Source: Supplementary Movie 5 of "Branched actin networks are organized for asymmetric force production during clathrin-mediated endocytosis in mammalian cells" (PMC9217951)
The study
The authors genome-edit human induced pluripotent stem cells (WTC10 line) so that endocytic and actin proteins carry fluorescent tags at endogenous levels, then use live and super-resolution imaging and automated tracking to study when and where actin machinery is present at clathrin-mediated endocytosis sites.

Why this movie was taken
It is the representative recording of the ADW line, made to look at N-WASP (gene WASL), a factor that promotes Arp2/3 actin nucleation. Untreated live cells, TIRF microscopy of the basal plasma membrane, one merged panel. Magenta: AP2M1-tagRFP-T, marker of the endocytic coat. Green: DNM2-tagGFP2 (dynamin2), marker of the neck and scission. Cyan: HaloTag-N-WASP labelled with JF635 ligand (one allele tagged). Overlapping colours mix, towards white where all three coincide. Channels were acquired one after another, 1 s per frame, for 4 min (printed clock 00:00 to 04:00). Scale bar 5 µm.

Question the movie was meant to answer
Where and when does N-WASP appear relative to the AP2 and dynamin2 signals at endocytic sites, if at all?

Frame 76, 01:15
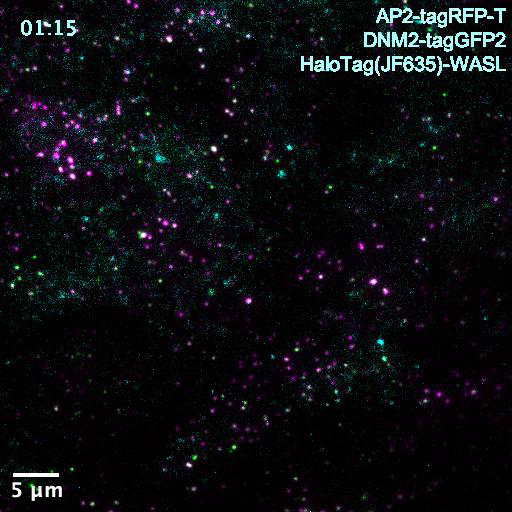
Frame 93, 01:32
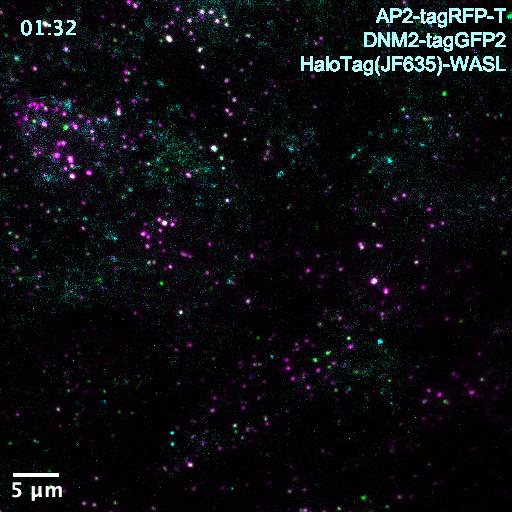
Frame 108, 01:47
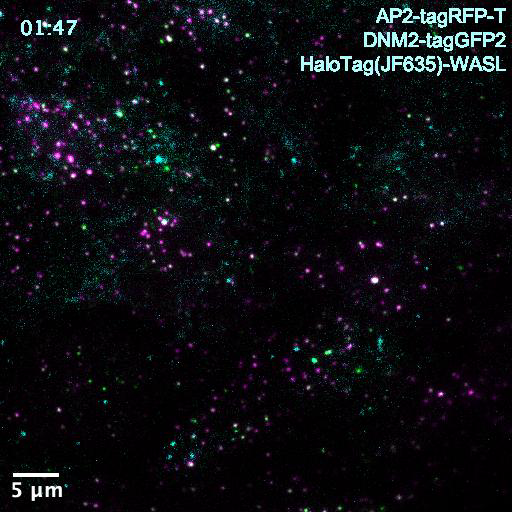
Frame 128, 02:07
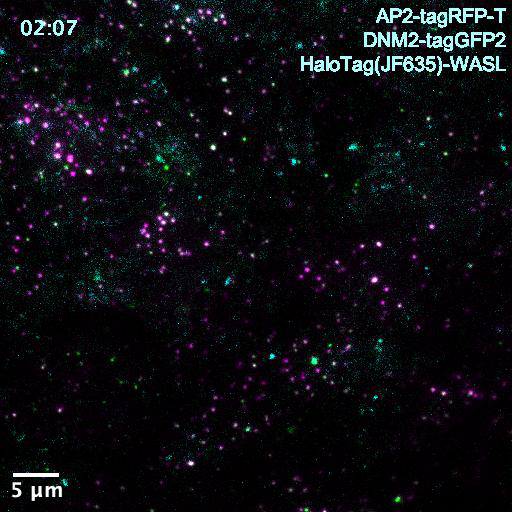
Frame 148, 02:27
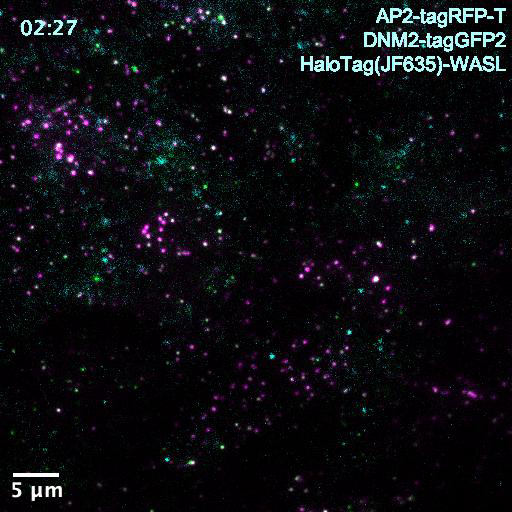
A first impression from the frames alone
A pulsing N-WASP focus without an AP2 coat stays at one place for about three minutes. Seen: N-WASP condenses out of haze by about 01:10, then repeatedly compacts, spreads and re-forms at nearly the same place. It is strongest near 02:43-02:44, loosened by 03:01 and compact again by 03:12-03:20. AP2 does not follow it. Known: N-WASP pulses at pits last seconds and end with dynamin2, so this is a different behaviour. Inference: a fixed scaffold may be re-igniting Arp2/3 activation, such as a podosome-like or invadosome-like core, an adhesion, or a self-excited Cdc42/PIP2/BAR-protein patch. A dye or protein aggregate is less likely because the focus disperses and re-forms.

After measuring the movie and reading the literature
A flickering N-WASP spot with no clear coat
In one human stem cell, an actin-triggering protein gathers at one fixed spot under the cell for almost three minutes, brightening and dimming irregularly with no endocytic coat that this compressed movie can show.

The limits come first. This is one focus in one cell, seen in a compressed merge. No actin, adhesion or dye-only control exists for it, so neither what it is nor why it pulses can be tested here.

N-WASP switches on the Arp2/3 complex, and the paper follows its brief arrival at endocytic pits. The first reader noticed a place where N-WASP stays. That is real. The longest-lived N-WASP focus in the movie lies at (158, 158). It is faint at first, steps up at clock 01:11 and remains within about 0.3 µm to the end. It dims to about 20-55% of neighbouring peaks and recovers at least eight times, with slow variance about eight times the white-noise expectation, while the field varies 6-8%.

Several things weaken the stronger story. The surges have no significant period (p = 0.45). Slow flicker is shared by all 11 of 11 long N-WASP foci. Centre and surround brighten together, so the focus swells rather than trading signal with the haze. The missing coat also needs care: the red signal has a central excess of 17.7. Pasting pure cyan blobs into quiet places and recompressing gives a false excess of 11-21, and the residue has no round shape, so AP2 is not needed. Yet about 15 units persist when N-WASP is dim, so a weak coat is not excluded. The same test removes most of the central dynamin2 signal as evidence. What remains is a dynamin2 gain at matched N-WASP brightness, 23 to 40, and a late centroid offset of 0.27 µm against 0.10 µm for beads.

Two or three of the ten other foci keep AP2 when N-WASP is off and look like stalled endocytic sites. In the Arp2/3-tagged sister line, 13 of 19 long foci are AP2-poor, some with several surges. My best explanation is a stationary cortical nucleation patch, node-like or podosome-like (48%), then a stalled site with an unresolved coat (27%), then an internal membrane at the rim of the TIRF field (13%). Actin here is inferred.

The paper does not report it: AP2 defined every tracked event, Fig. 6 boxes another region, and Supplementary Fig. 7b concerns pits. The nearest opened paper, PMC5708734, has N-WASP visiting ventral podosome-like actin clusters in NRK cells. What is left as new is the setting and the three-minute stay, n = 1. Raw channels with an actin, Tks5 or paxillin marker would decide it.

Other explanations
1. Long-lived, stalled endocytic site with a coat too dim to resolve (27%). For: two or three of the other ten foci ((341,380), (356,272), perhaps (126,430)) keep AP2 excess 15-20 when N-WASP is off, and flicker in the same way; residue 14.8 +- 3.3 here with N-WASP dim. Against: no round AP2 spot; longest N-WASP residence of all.
2. Intracellular membrane (endosome, Golgi, ciliary base) at the edge of the TIRF field moving in z (13%). For: sits in a dynamin2/N-WASP haze; core and surround covary. Against: fixed in xy; dynamin2 does not drop with N-WASP.
3. Self-excited Cdc42/BAR-protein oscillator (5%). No significant period (p 0.45), although an excitable site need not be periodic.
4. Dye or tagged-protein aggregate (4%). Against: dims strongly and returns, builds up during the movie. No JF635-only control exists in these movies.
5. Display, laser or focus flicker (3%). Field varies 6-8%, focus by tens of percent.

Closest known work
Nearest, opened: PMC5708734. Halo-N-WASP, cortactin, Tks4 and Tks5 transiently recruited to ventral 'actin podosome-like clusters' in NRK cells by TIRF. Same: N-WASP arriving repeatedly at small ventral actin foci. Differs: overexpressed, single-molecule residencies 0.02-0.17 s, clusters often tracked tens of seconds and moving, no AP2/dynamin2 in the passages read. Left as new: ensemble N-WASP at one fixed site for almost three minutes, at endogenous level, in an iPSC (1 focus).
PMC10202956 (opened): single podosomes oscillate, period of minutes, in dendritic cells; F-actin and vinculin, clustered.
PMC5511353 (opened): N-WASP at long-lived clathrin plaques in HeLa; clathrin-positive.
PMC12864879 (opened): Cdc42-FBP17-N-WASP clusters on curved membrane; nanobars and reconstitution.
PMC3323523 (opened): dynamin-actin feedback at pits; search words hit only references.
PMC3857171 (abstract only): dynamin needed at podosomes of v-Src fibroblasts.

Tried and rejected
Periodicity: none. Field-wide flicker: too small. Core/haze trade-off: they covary. Odd/even-pixel noise split: uninformative because neighbours are correlated by compression. Dynamin2 dip at the maximum: clipping. Central dynamin2 enrichment taken at face value: withdrawn, compression alone makes as much; only the matched-N-WASP gain and late offset are kept. 'AP2 truly missing': narrowed to 'not above the compression level'. 'Most other foci sit on dim AP2': narrowed to two or three of ten. Slow flicker as a special feature: rejected, 11 of 11 foci.

